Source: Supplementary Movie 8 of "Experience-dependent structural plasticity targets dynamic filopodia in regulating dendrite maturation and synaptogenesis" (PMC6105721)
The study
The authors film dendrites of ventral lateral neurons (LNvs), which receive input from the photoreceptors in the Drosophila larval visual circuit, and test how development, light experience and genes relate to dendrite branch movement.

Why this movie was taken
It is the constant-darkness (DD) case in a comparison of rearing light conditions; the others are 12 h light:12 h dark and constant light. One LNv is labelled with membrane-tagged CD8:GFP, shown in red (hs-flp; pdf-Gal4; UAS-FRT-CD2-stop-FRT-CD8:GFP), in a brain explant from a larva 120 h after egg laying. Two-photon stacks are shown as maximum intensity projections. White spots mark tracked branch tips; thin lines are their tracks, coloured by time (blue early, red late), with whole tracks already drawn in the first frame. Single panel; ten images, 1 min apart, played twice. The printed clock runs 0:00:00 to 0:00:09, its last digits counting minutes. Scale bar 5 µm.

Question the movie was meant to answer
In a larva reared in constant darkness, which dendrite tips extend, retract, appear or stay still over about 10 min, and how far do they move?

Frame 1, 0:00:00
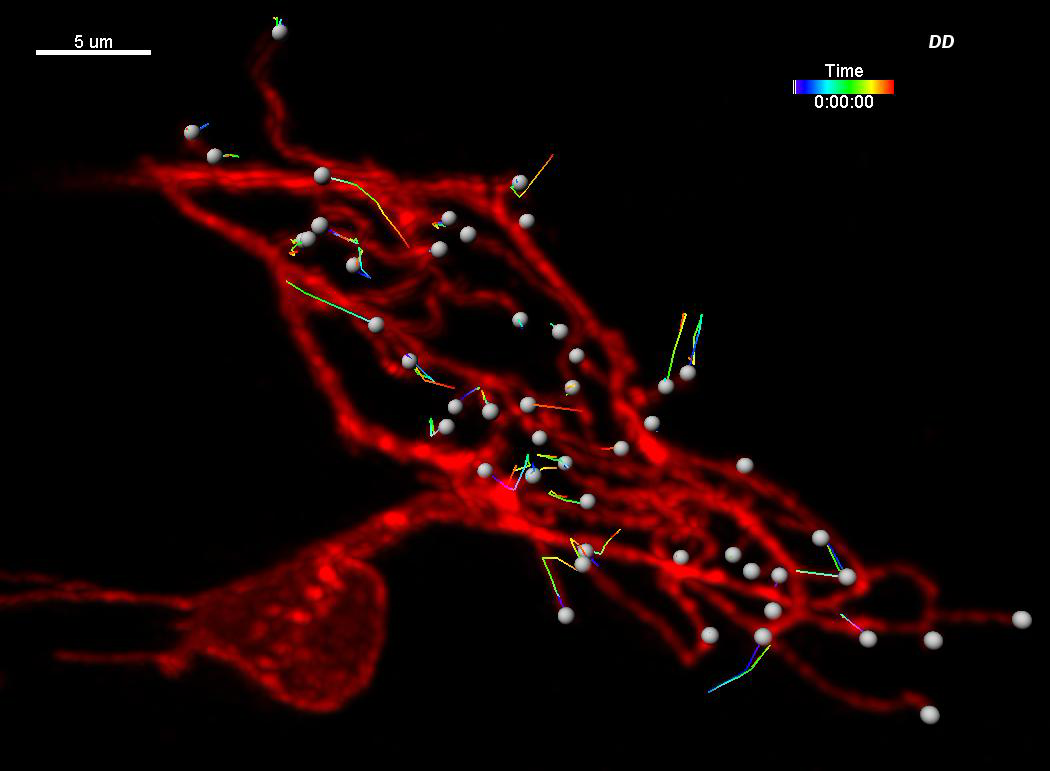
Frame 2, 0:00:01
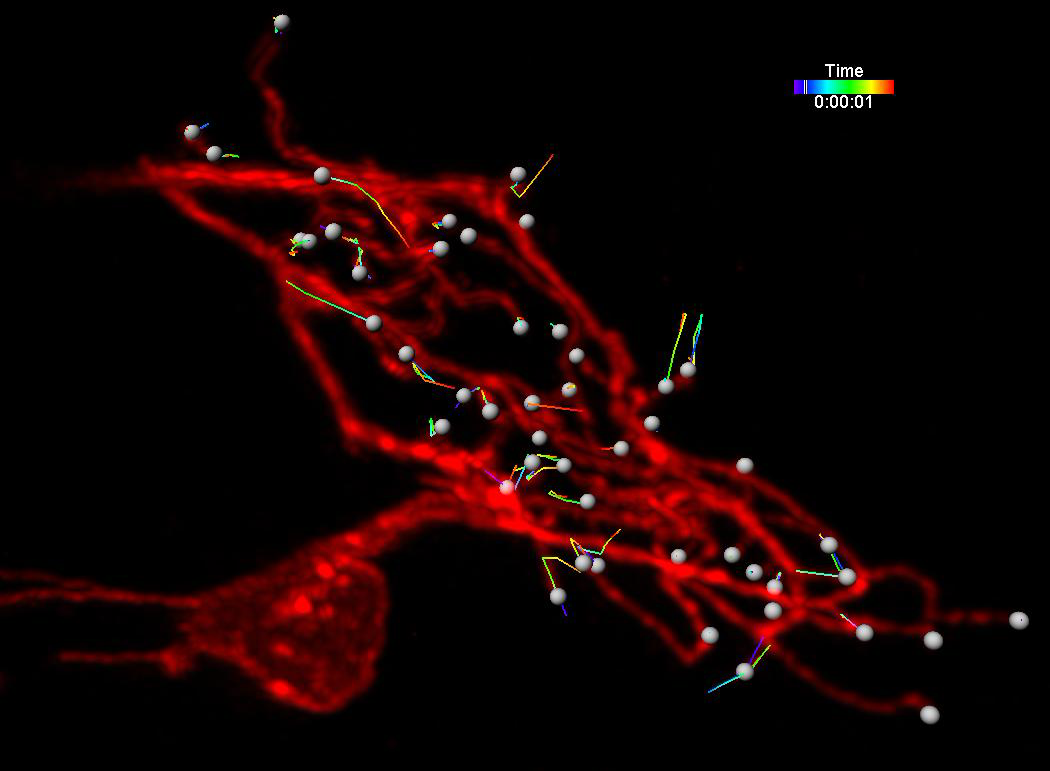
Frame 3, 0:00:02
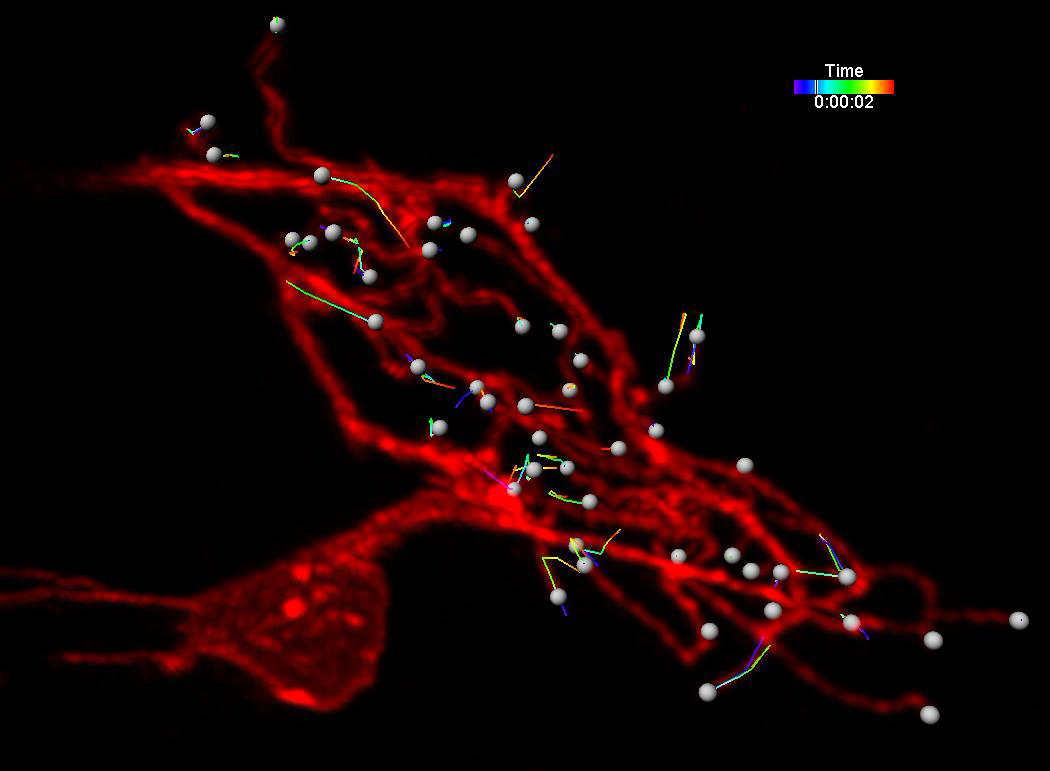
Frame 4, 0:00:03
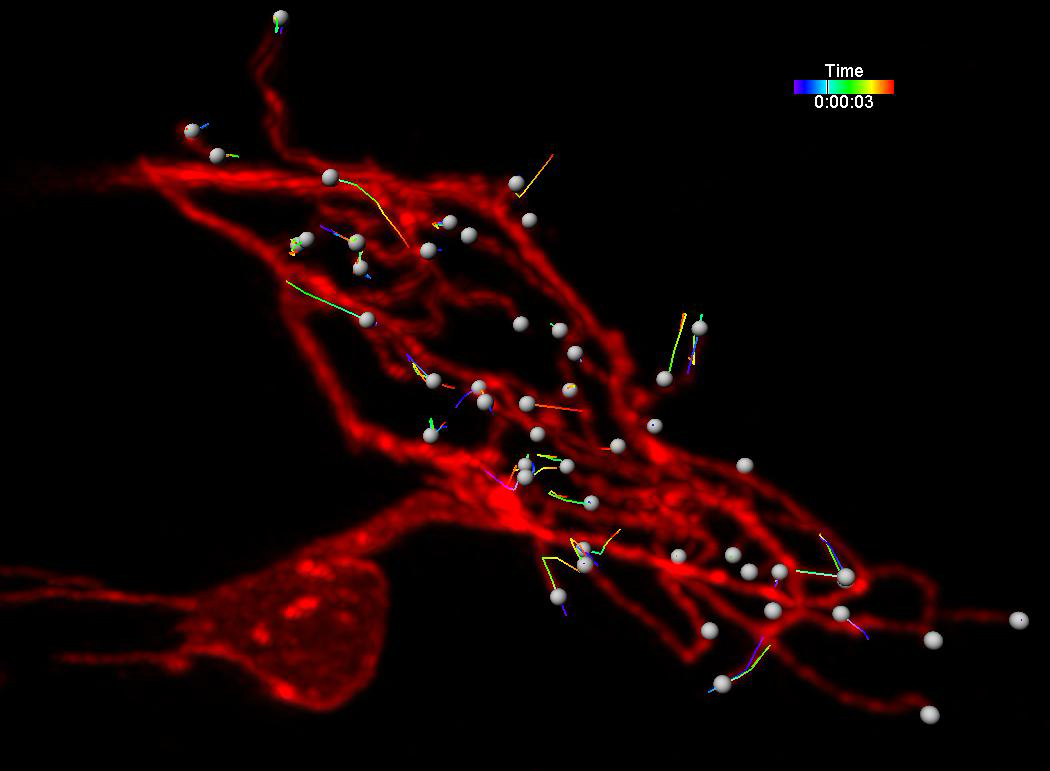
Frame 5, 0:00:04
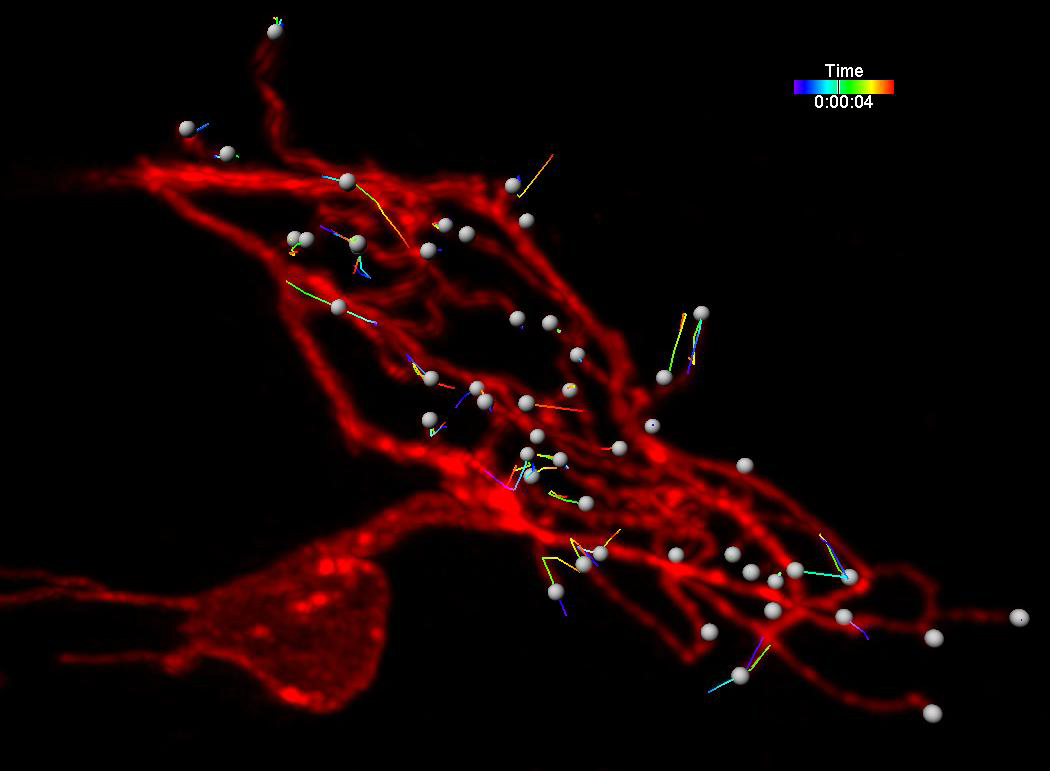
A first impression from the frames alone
Two sister threads reach the same point, coincide for about two minutes, then withdraw one after the other. Seen: the tracks of two tips meet at one vertex inside the distal bend. One thread already bridges the gap from the inner branch. The second extends about 1.6 µm to essentially the same projected point by 0:00:02, and at 0:00:02-0:00:03 the two tips can hardly be told apart. At 0:00:04 the bridging thread collapses about 2.3 µm in a single step, and by 0:00:06 the second has gone back to near its start. Known: branches of one neuron often repel each other on contact through Dscam1-type self-recognition, and larval sensory-neuron dendrites show contact-induced retraction. Inference: this may be a self-contact event that triggers successive withdrawals in an LNv, which would explain the abrupt one-step collapse. The notes treat the two threads as independent. One pair in projection cannot prove contact.

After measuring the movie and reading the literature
Two dendrite tips cross paths, then both withdraw
In one dark-reared fly larva, two fine branches of one neuron end at almost the same spot in the flattened image for about two minutes and then withdraw one after the other, but the movie cannot show that they touched or that touching made them withdraw.

Two tests would decide this finding and neither can be run on the movie: how far apart the tips are in depth, and whether withdrawal follows true encounters more often than it follows depth-separated crossings. The claim I keep is therefore small: in 1 of 1 pair examined, in one neuron of one movie, two tips coincide in projection and then withdraw.

Seen. In this dark-reared LNv a fine branch spans a loop at the far end of the arbor for four images. A second tip, from the upper outer limb, extends about 1.6 µm in one minute to the same projected point at clock 2. The markers overlap at clocks 2 and 3. At clock 4 the first has collapsed by 2.3 µm in one step. The second stays one more sample, starts back at clock 5 and is near its start by clock 6-7. Fluorescence beside the drawn lines is lost as each withdraws, so the threads are real. The second half of the file is a replay.

Untested: contact, cause and mechanism. Each marker is about 0.8 µm wide. At clock 3 one disc lies wholly in front of the other, which by geometry implies a depth gap above about 0.3 µm with no upper limit (inference). That neither proves nor excludes contact. The first tip was already there in two samples before the second arrived, and the second outstayed it.

A weak proxy does not favour contact: tips with a neighbour within 1 µm moved in 19/54 steps, others in 128/352, and five other movies show no consistent excess. It uses projected distance, counts all movements, and misses overlapping markers, including this pair. Against my reading, single steps above 1.8 µm are rare here, 3 of 406 linked steps, so the timing of the collapse is suggestive. Against the contact reading, the paper's pooled data show that about a fifth of retractions in darkness exceed 2 µm, and most last one minute.

I judge independent excursions crossing in projection most likely (about 70%) and tip-tip contact possible (about 15%). The paper draws these tracks in Fig. 4a; the passages I found do not discuss tip encounters. The nearest opened work is contact-triggered retraction in worm PVD, with fly class IV dendrites next. Dscam1 knockdown left dendrite spacing unchanged in five tested fly interneuron types, so Dscam1 should not be assumed. What is left is one possible LNv instance. The authors' exported 3D tip coordinates would settle the depth question.

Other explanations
1. Contact between the tips triggers withdrawal, about 15%. For: order, timing and the rare one-step collapse; contact-triggered withdrawal is known in other neurons. Against: n = 1; depth unknown and at least about 0.3 µm apart at clock 3; B stayed one sample after A left; no proximity effect in the proxy.
2. Each tip meets the outer limb or an unlabelled partner and withdraws from that, about 10%. For: both stop just inside the outer limb. Against: partner not visible, depth unknown.
3. Marker error such as identity swap, about 5%. For: the jump occurs while markers overlap and tips are marked manually. Against: fluorescence along A's line is lost at clock 4 and along B's line at clock 6. Exact tip positions and which marker is in front remain uncertain.
4. Drift or image change: rejected; drift is below half a pixel to clock 6 and the loop outline is steady.

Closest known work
Nearest: PMC6605669 (opened, passages): C. elegans PVD sister dendrites grow toward each other and retract after mutual contact. Same proposed sequence; there contact is measured and many events and mutants are used.
PMC12217211 (opened, passages): fly class IV sensory dendrite tips retract after colliding with a shaft; it says direct collisions should be much rarer in 3D arbors. Different neuron and geometry.
PMC6105721 (source, opened): same neuron type and same tracks; the passages read do not analyse encounters.
PMC3788765 (opened, passages): rat hippocampal dendritic filopodia contact each other, mostly for at least 1 h, then detach and retract; far longer.
PMC9417601 (opened, passages): Dscam1 knockdown did not alter dendrite spacing in five interneuron types tested but did in some efferent neurons. I did not verify whether LNvs were among them.
PMC7837678 (opened, passages): discusses Dscam-based self-avoidance in class I sensory dendrites.
PMC11272162 (search result only, not opened): Netrin/Dscam1 in s-LNv axon projection.
What is left as new: one possible, unproven instance in an LNv dendrite.

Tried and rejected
Repeat of the event: second half is a copy. Drift: too small near the loop. Drawn lines without a real thread: rejected by fluorescence beside the lines. Depth from the flipped Fig. 4a: resolution too low and a flip adds little depth information. Automatic counting of overlapping tips: too many ambiguous losses and reappearances, so no encounter rate is claimed. First crop was the wrong site.

